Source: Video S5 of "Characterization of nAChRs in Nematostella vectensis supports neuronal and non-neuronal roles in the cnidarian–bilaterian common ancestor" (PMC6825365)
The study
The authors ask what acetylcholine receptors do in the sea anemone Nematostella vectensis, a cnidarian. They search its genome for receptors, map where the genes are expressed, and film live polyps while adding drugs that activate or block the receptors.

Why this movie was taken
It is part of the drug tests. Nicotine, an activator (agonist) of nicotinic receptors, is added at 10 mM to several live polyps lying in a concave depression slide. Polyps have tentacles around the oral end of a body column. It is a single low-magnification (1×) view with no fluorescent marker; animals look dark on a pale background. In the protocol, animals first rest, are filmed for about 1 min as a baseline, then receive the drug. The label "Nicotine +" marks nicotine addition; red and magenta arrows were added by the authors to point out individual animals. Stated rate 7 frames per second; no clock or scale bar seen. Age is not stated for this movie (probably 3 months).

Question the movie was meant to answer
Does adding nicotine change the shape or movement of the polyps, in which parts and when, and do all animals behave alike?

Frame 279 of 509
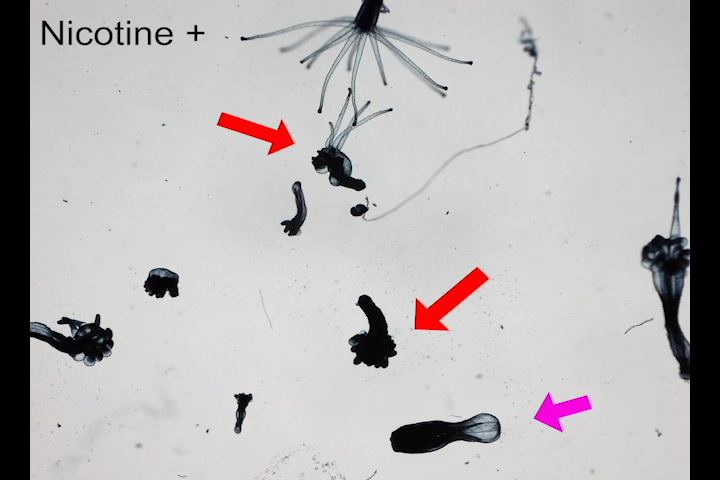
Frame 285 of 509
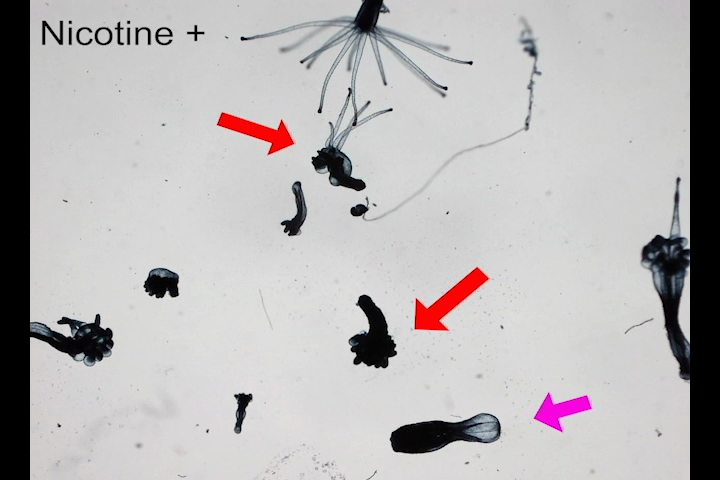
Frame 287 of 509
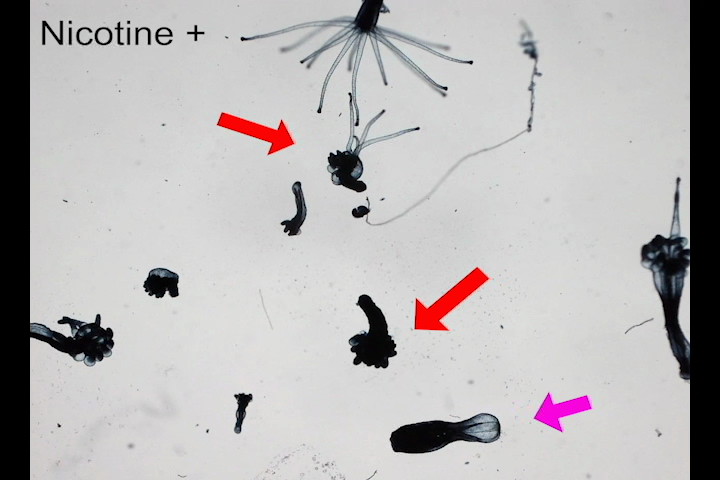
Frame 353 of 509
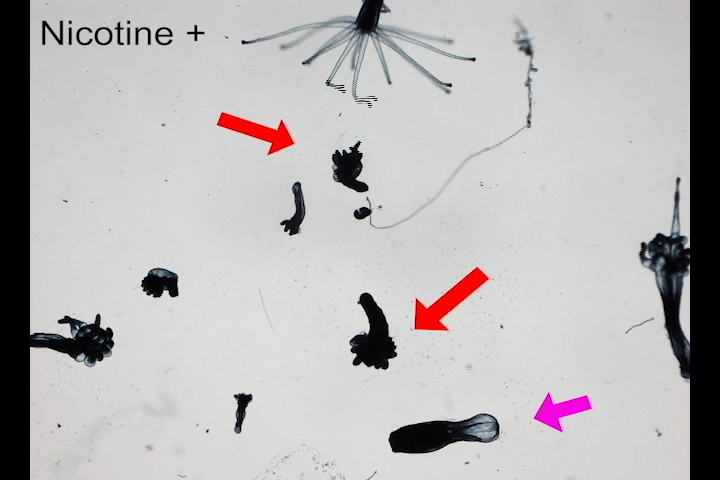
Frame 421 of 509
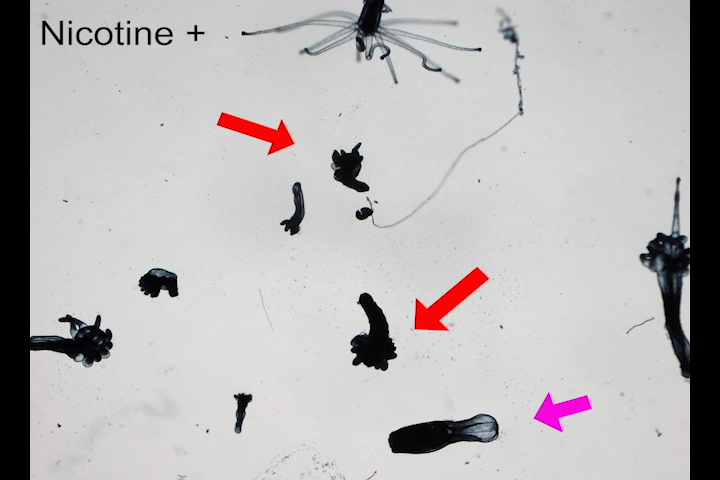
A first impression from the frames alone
Late tentacles bend at the tip first, then loop, then shorten. Seen: in the last responder, tentacles bend near the dark tip (frames 332-346), then form a hook or loop (361-404), then become a short hook near the mouth (418-421). Early responders' tentacles were short and dark within one image step (frames 101, 116). Inference: late tentacles may meet a lower or slowly rising dose and respond first at the tip, perhaps because it is richer in stinging or sensory cells or is reached first. If so, slow tip-first looping and one-step collapse may be low-dose and high-dose forms of one response. Against this, another tentacle of the same crown did collapse in one step, and early steps may hide a brief tip-first phase.

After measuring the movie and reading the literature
Drugged anemone tentacles often hook at outer end
In nicotine, tentacles of 4 of 8 sea anemones hooked or darkened at the outer end while the shaft stayed pale and extended, early as well as late, but a similar hooking was seen in an anemone given only plain medium.

The tests that would settle the cause - a local puff, a dose series, a known frame rate and a vehicle hook rate - cannot be run on these files, and the one control that bears on it goes against a nicotine-specific reading: 1 of 4 medium-only polyps viewed closely hooks and loops its tentacles.

The described sequence is real. In the top polyp, tentacle A turns by about 30, 50, 100 and 115 degrees over its distal third from frame 312 on, after staying within 10 degrees, while the basal part is unchanged. B does the same at 349-357. Two more tentacles of the crown hook by eye. Details weaken a strict order: A partly straightened at 327, both shortened by about 5 px before bending, and A darkened only after it bent. The bend lies 12-15 px behind the tip.

The proposed meaning fails. It set slow, tip-first late tentacles against one-step early ones. In the left polyp, by the plume, an early tentacle darkens at its outer end at 102-109 while the shaft stays pale, and shortens from 105 to 58 px. Its tip was already curved before this, so the hook itself is partly old, but the distal-first darkening is not late. By eye 4 of 8 polyps show a distal hook or dark end on a pale shaft, at early, middle and late times; 1 shows none and 3 are unclear. Other tentacles of the same animals collapse in one step, which a coarse image interval could partly explain.

Did the drug reach tips first? It enters from below and higher animals respond later (rho 0.87, n = 8; four other distance tests not significant). One upward-pointing tentacle hooks at its far tip although its base is nearer the source. That is one case, by eye, with stirring and neighbour contact unresolved.

The paper reports shortening and percent contracting, also in Fig 4 and Fig S4. Its receptors alphaC and alphaD at tentacle tips make distal sensitivity plausible but untested. Local contraction is known after touch. I read this as ordinary, uneven tentacle contraction that in some tentacles shows first at the outer end. Seen: the order in three traced tentacles of two polyps. Untested: nicotine as cause of the hook, and the muscle mechanism.

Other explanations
1. Low or slowly rising dose makes late tentacles hook (about 10%). For: swirls show the drug entering at the bottom; onset order follows vertical position, rho 0.87, p 0.005, n = 8 polyps, onsets by eye; the top polyp is last. Against: an early tentacle near the plume darkens distally first, and late tentacles do not always hook. The vertical test was one of five; the four with distance from guessed sources were not significant (rho 0.36-0.58). Local dose is unknown.
2. Tip reached first by drug (about 15%). For: the top polyp's tips and the left polyp's lower tentacle point towards the source. Against: 1 upward-pointing tentacle of the upper-arrow polyp hooks at its tip at 267-312 though its base is nearer the source. Stirring could undo this.
3. Touch or chemicals from the neighbour (about 10%). For: neighbour tentacles swing beside A and B just before they bend. Against: they lay beside B from the start, and the outer two hook later with no neighbour close.
4. Spontaneous or disturbance-evoked flexion, including feeding-like flexion (about 10%). For: vehicle polyp, 1 of 4; tip of B goes towards the mouth. Against: no hook seen in the sampled images of the top crown before 312. With 4 of 8 against 1 of 4, the rates cannot be told apart.
5. Blended frames, drift or focus: rejected; the bend lasts over stable images while neighbouring tentacles stay straight.

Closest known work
Nearest: PMC6825365 (source, opened), same species and drug, tentacle shortening; differs in giving no order along the tentacle.
PMC8846589 (opened by search terms): touch on the distal tentacle gives local contraction of longitudinal muscle, stronger touch pulls tentacles in, and hair cells occur at tentacle tips. Same: local contraction. Differs: touch, and no hook sequence in the passages read.
PMC7250568 (opened by search terms): Nematostella nematocytes respond to acetylcholine and nicotine; prey extract contracts tentacles. Differs: cell physiology, no order along the tentacle.
Left as new: only the description of distal-first hooking in nicotine, in 4 of 8 polyps of one movie. Eight searches (27-30, 33-35, 38) found no such report; they cover titles and abstracts of open papers only. Hydra tentacle writhing is an unchecked lead from memory.

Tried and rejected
First automatic trace of the early left tentacle ran along the body and frame edge at 12-102; repeated with a restricted window, where 12-87 still overran the tip, so baseline curvature is not given for those frames. Traces through overlaps and loops in A and B were dropped. Region-wide frame-difference onsets were contaminated by drift, label and arrows, so onsets were read by eye. Distance from four guessed sources was not significant. Hooks per tentacle were not counted in vehicle because tips are small; four vehicle polyps were only viewed.

